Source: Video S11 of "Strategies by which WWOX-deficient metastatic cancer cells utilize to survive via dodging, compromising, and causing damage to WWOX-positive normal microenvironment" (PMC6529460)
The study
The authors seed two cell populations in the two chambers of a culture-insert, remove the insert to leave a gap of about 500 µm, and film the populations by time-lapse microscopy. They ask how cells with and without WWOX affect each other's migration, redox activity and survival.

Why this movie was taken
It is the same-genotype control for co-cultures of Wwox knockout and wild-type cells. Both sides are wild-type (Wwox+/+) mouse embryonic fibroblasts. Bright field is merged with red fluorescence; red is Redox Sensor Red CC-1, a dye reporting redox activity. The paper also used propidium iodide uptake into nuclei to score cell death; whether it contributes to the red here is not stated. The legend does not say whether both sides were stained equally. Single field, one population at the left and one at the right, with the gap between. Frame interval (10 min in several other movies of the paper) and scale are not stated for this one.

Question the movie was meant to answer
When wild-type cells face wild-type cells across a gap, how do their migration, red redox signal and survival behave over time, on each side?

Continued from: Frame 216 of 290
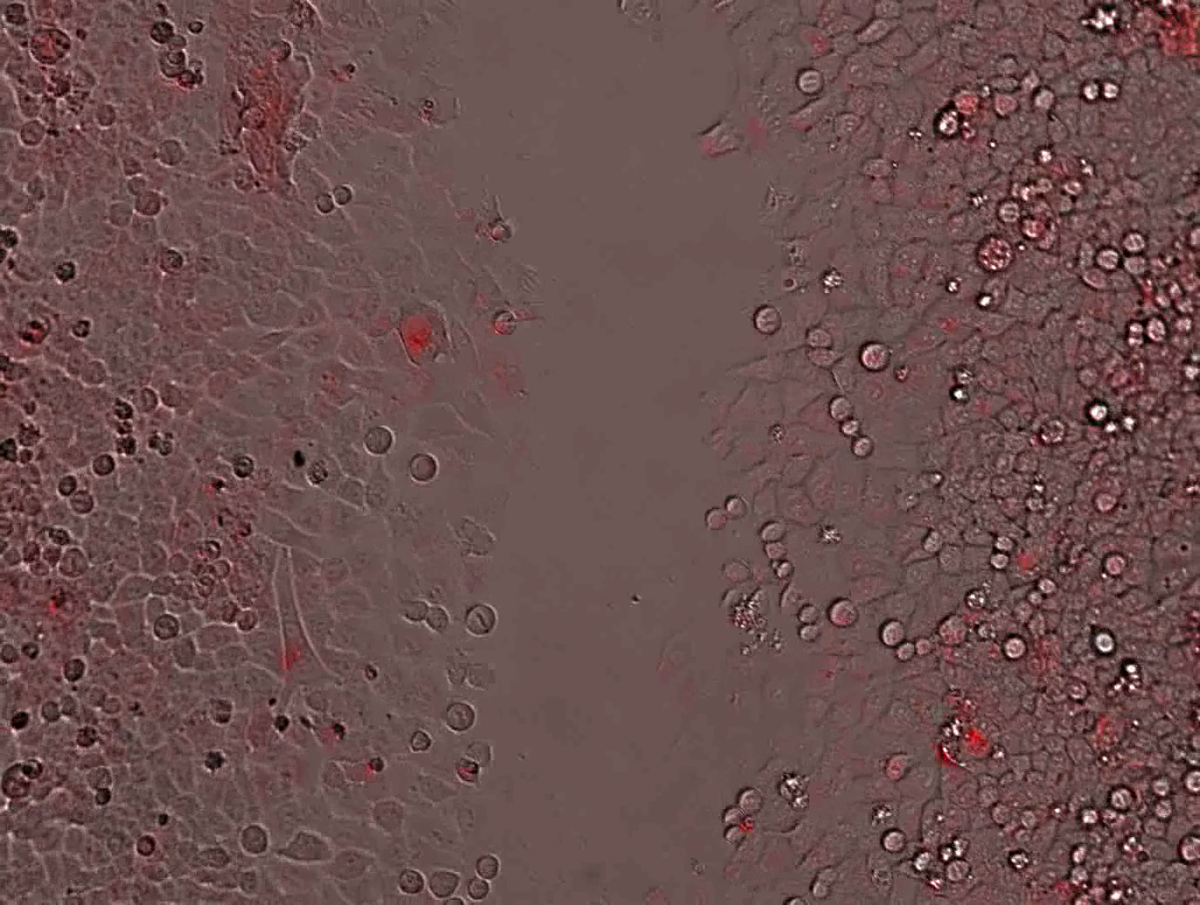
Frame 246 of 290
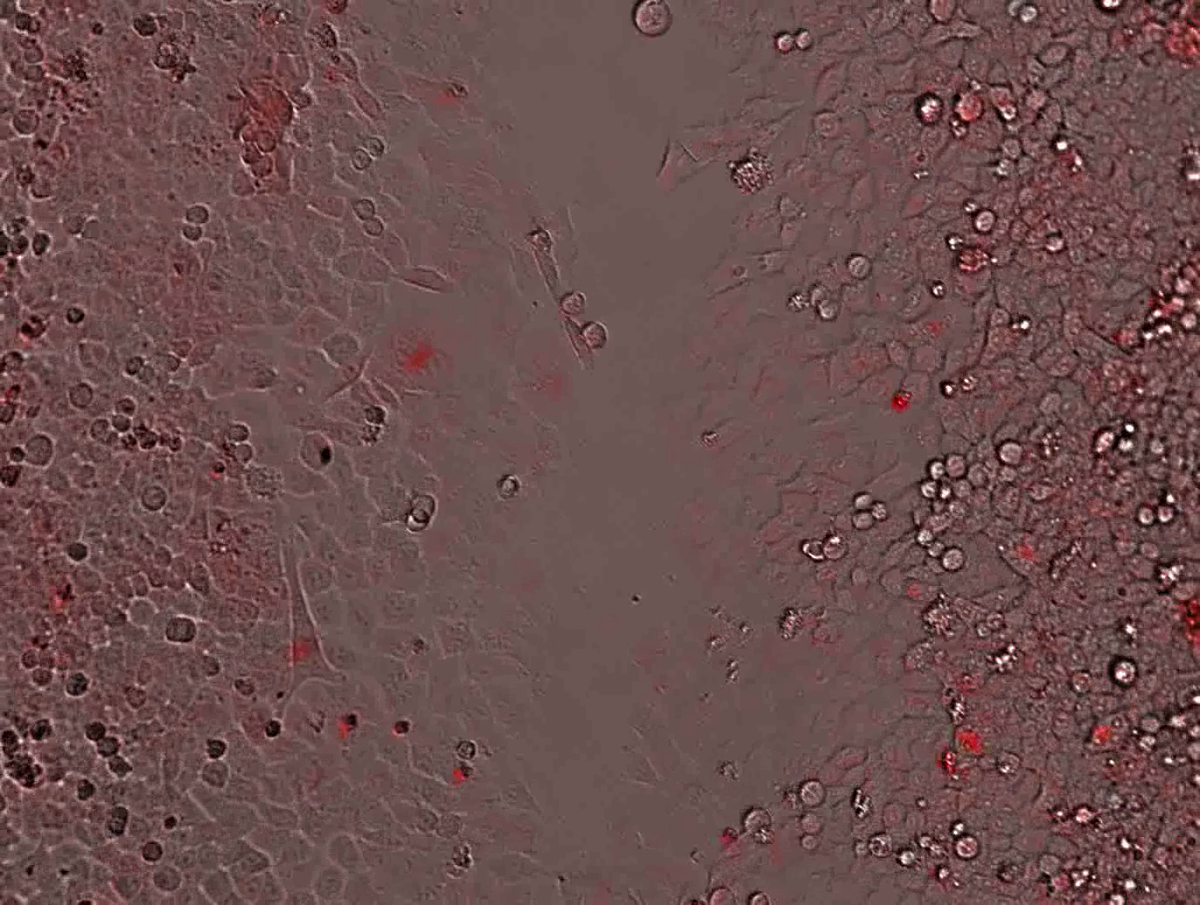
Both fronts surge inward because the fibroblasts that had rounded along their edges leave mitosis and re-spread. Within about 10 frames most of the round cells on the lower left margin flatten into lamellae. The right margin follows, its low, thin cells reaching well past the old edge, most clearly in the lower half. The granular right cluster breaks into scattered bodies that stay put as living cells spread past them, so local death does not block advance.

A left pioneer rounds ahead of the sheet, beside two other stray cells, and divides about four frames later. Its two daughters draw apart while joined by a thin bridge and stretch into a spindle, as another pioneer rounds beside them, so division does not require contact with the main sheet. High in the gap, two cells abruptly become oversized spheres; one breaks into smaller bodies after about 14 frames, while the other shows a plate-like bar and stays undivided, probably in delayed mitosis.

Behind the left margin, another oversized sphere becomes several unequal bodies, then one vacuolated body, perhaps by failed cytokinesis or engulfment. Beside the upper right pioneer, a granular ball appears late, probably dying.

The dye-rich left cell remains spread. On the right, one small rounded body brightens persistently, fitting dye uptake, stress or death; neither sheet shows a collective Redox Sensor Red CC-1 response at the fronts.

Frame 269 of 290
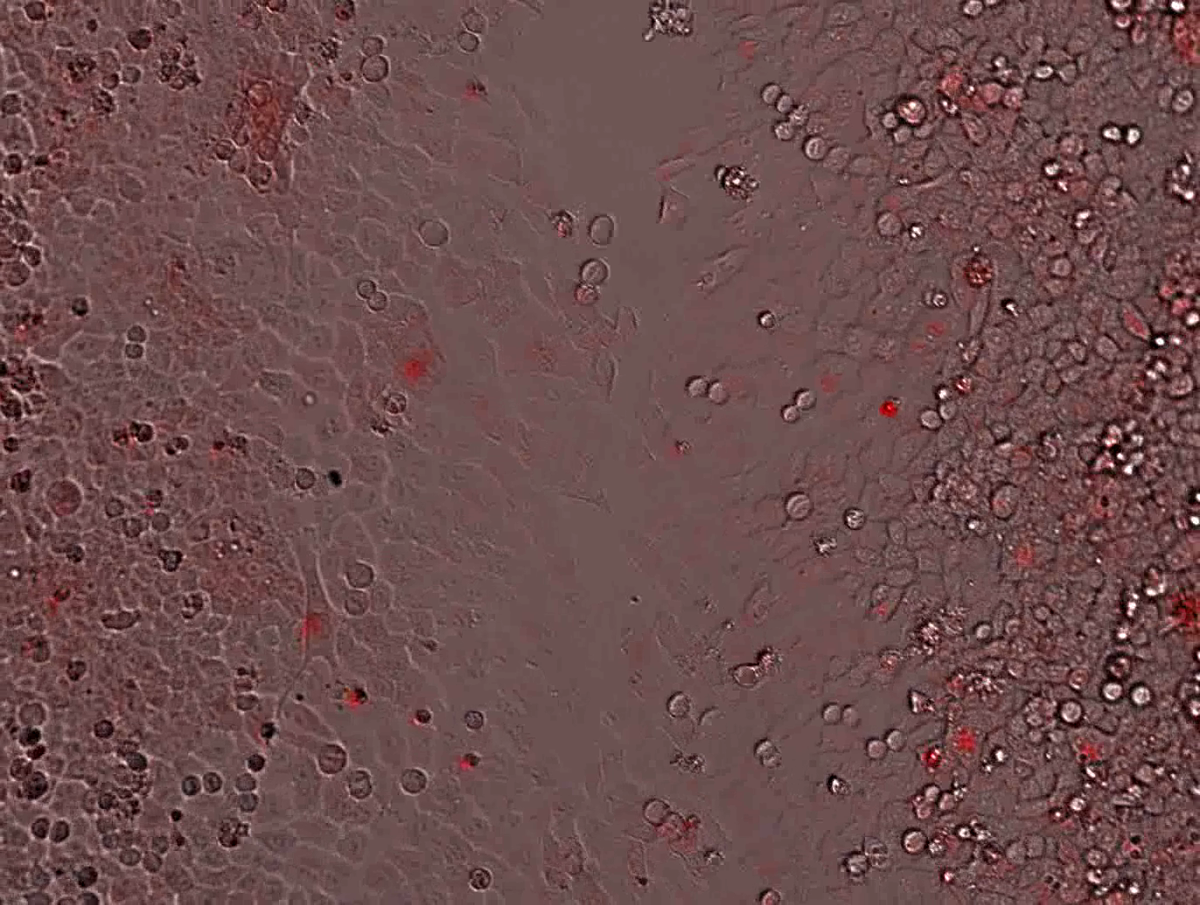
The two fibroblast sheets have nearly closed the lower gap, where thin lamellae from both sides now lie so close that some probably touch; farther up, bare substrate still separates them. If contact inhibition works here as in fibroblasts generally, protrusions should stall where the fronts meet, but these frames are too early to show it.

On the right, clustered round cells behind the margin flatten into a patch of polygons within about 11 frames, so most were viable daughters. Others replace them: a large sphere near the edge becomes a pair within four frames, and a cell beside the bright red body also divides, so that body does not visibly harm its neighbour. The left sheet largely catches up with its pioneer cells, several of which round up again.

The oversized sphere high in the gap turns lobed, then becomes a refractile cluster, probably death after abnormal mitosis. A granular right-hand remnant gains a smooth bubble, suggesting membrane failure. Redox Sensor Red CC-1 stays patchy, without a response at the meeting fronts.

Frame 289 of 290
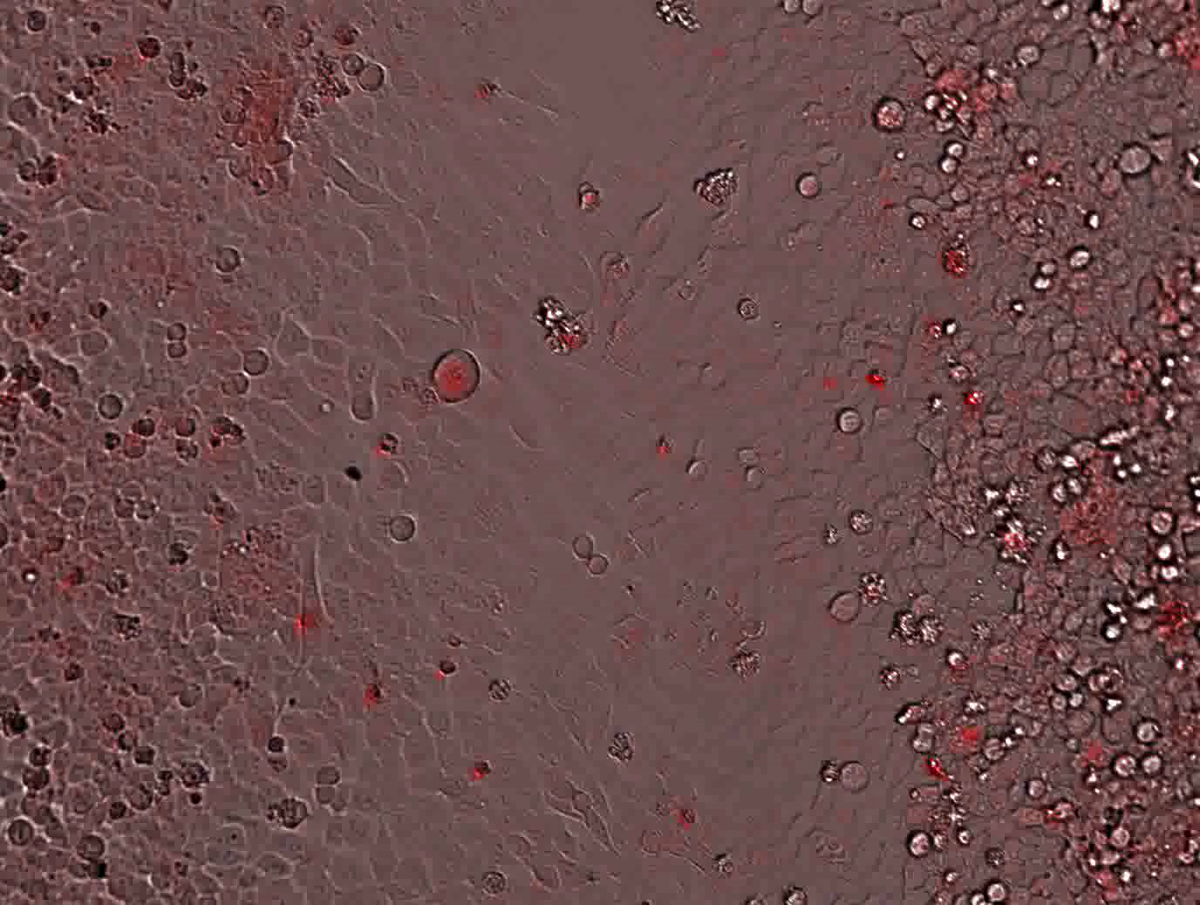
The fibroblasts have joined the two sheets into a thin, nearly continuous layer through the lower and middle gap, leaving a shrinking bare wedge only at the top. Most round cells near both fronts re-spread, and the cells show no obvious piling where the sheets meet, which fits contact inhibition of locomotion without proving it. Division has not stopped there: a round pair, probably daughters, sits in the former gap.

The dye-rich left cell stays spread until the last step, then appears as an oversized sphere, probably re-entering mitosis; a few time points seem to be missing just before this, so it may have rounded more slowly than it looks. Its granular Redox Sensor Red CC-1 becomes compact, again fitting cell thickening.

Death continues locally. Near the meeting zone, a flat cell with faint granular dye, probably descended from the lower dye-rich cell, rounds up, stays smooth for about four frames, then bursts into a refractile, partly red cluster. The dye was there before the burst, so its red does not require propidium iodide. On the right, the smooth bubble on the granular remnant persists until it collapses to a crescent near frame 286, as a blister of a dead cell would. Neither death nor red signal concentrates along the contact line, so contact between wild-type cells provokes no visible collective response.

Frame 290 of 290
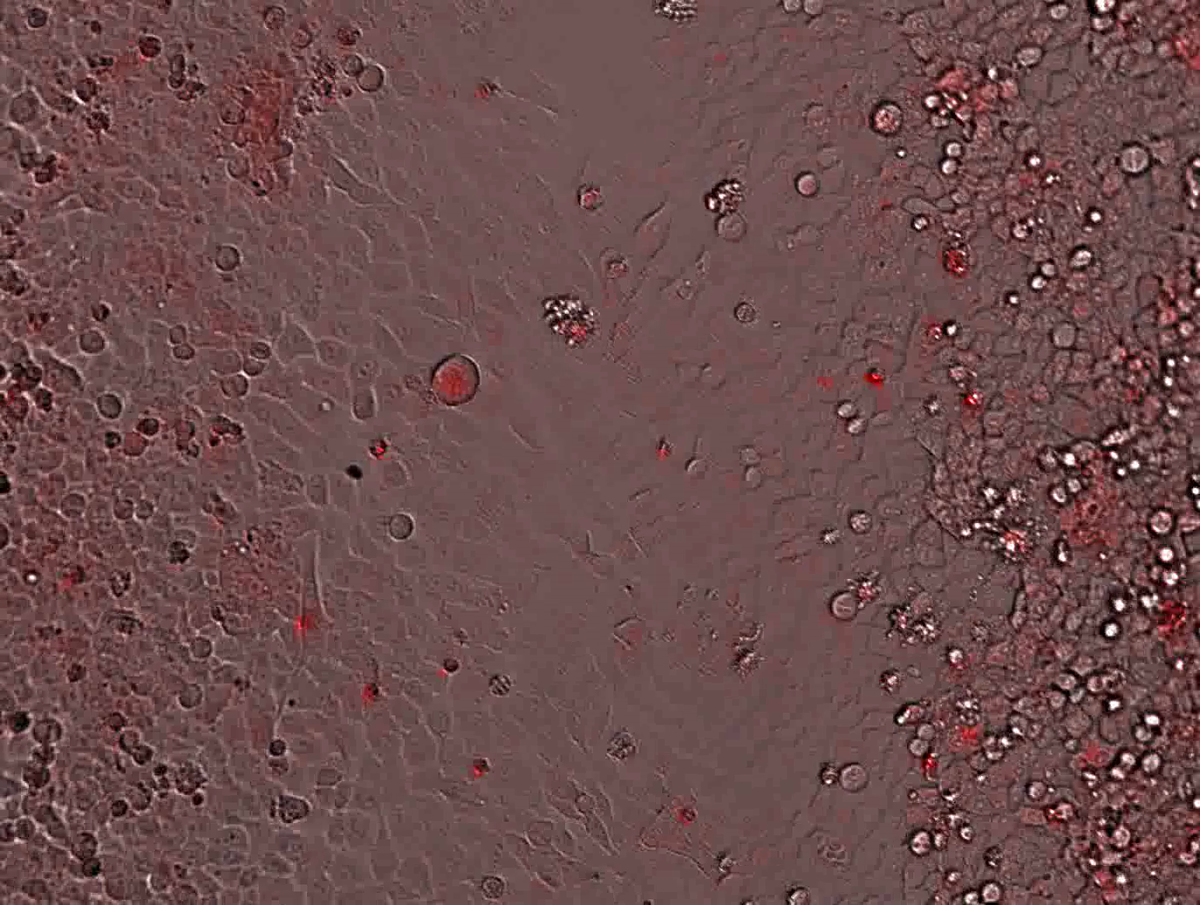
The joined fibroblasts keep dividing and re-spreading in this last step. The daughter pair in the former gap loses its round outlines and flattens into thin cells, while another pair behind the lower left front fades into low polygons. On the right, a single sphere becomes two smaller cells, probably by cytokinesis. Adhesion recovery after mitosis is therefore still filling the layer, although the bare wedge at the top persists.

The dye-rich left cell stays an intact sphere, so its fate remains open: mitosis or failing adhesion. Near the meeting zone, the partly red cluster gathers into a compact granular ball, and the refractile cluster higher up now has a smooth bubble beside it, perhaps a membrane blister during secondary necrosis, or a neighbouring cell.

Overall, wild-type cells migrate inward from both sides amid scattered death. Redox Sensor Red CC-1 shows no coordinated response at contact, though the dye's early passage from the left sheet to the right limits any comparison between sides.

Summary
Wild-type fibroblasts close the gap by combining crawling with division. Edge cells extend lamellae into free space, leave migration to round up and divide, then re-spread as daughters that rebuild the front. If frames are 10 min apart, which is not stated for this movie, it lasts about 48 h; two or three time points seem to be missing just before frame 289.

Through frame 43 (about 7 h), cells mainly settle, spread and divide, and the gap narrows by only about 5%. By frame 96 (16 h) both sides send pointed lamellae inward and the gap is a quarter narrower. Rows of round cells slow parts of the margins near frames 134 and 216 (22 and 36 h), and re-spreading follows each time. By frame 216 each front has crossed a little over a third of the original gap, roughly 5 µm per hour if the gap began at 500 µm. Thin cells nearly close the lower gap by frame 269 (45 h), and by frames 289–290 the sheets are joined except at the top.

Scattered cells fragment throughout, but living cells spread past the remains. Redox Sensor Red CC-1 leaves the left sheet, spreads through the gap as a haze (frames 3–6) and appears across the right sheet (frames 6–20). The sheets are about equally bright by frames 31–43, then both brighten slowly.

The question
The movie answers the question partly. Migration is clear: both wild-type fronts move inward by similar amounts (frames 1, 96, 216) and meet without obvious retreat or piling up (289–290). Survival is partly answered: most cells persist and many divide, while single cells on both sides fragment, with no concentration along the contact line. Death was judged by shape and not counted. Compact bright red bodies become about three times as common deep in the right sheet as deep in the left by the end, so an unequal loss of cells cannot be excluded.

The redox answer is weak. The large early change, left down and right up, looks like dye passing through the medium, perhaps with bleaching. The slow later rise on both sides, which is somewhat steeper on the right, could reflect crowding, thickness or redox activity. No burst accompanies contact. In the paper's knockout-facing movie the wild-type side gains more red signal over the gap by frame 21, but a haze crosses that gap too and display settings may differ.

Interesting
Dye crossed the gap before any cell did (frames 3–20): haze was strongest beside the left sheet, then the whole right sheet lit up. I am fairly confident that dye moved, less so how it was released. A mitochondrial dye is known to transfer through conditioned medium (PMC13030966). This would matter for any claim of remote redox signalling with this set-up. Medium from stained cells put on unstained cells, or a genetically encoded redox sensor on one side only, would test it.

Oversized cells round for long periods, split into three or more bodies, and then often fuse and flatten again (frames 31–56, 62–79, 88–105, 189–204); others die (116–118, 256–264, 282). They may be polyploid cells failing cytokinesis after multipolar mitosis. In other work tetraploid MEFs did this often without p53 and rarely with it (PMC3208627), so these MEFs may have a weakened p53 pathway; that is a guess. I am fairly confident that abnormal mitosis occurs. Histone and tubulin reporters, and a p53 check, would test it.

Edge cells seem to round in groups, then re-spread together (134–161, 216–246). Insert removal or free space may partly align their cell cycles; chance is possible, and I have low to moderate confidence. A FUCCI cell-cycle reporter, comparing edge with interior cells and an insert left in place, would test it.

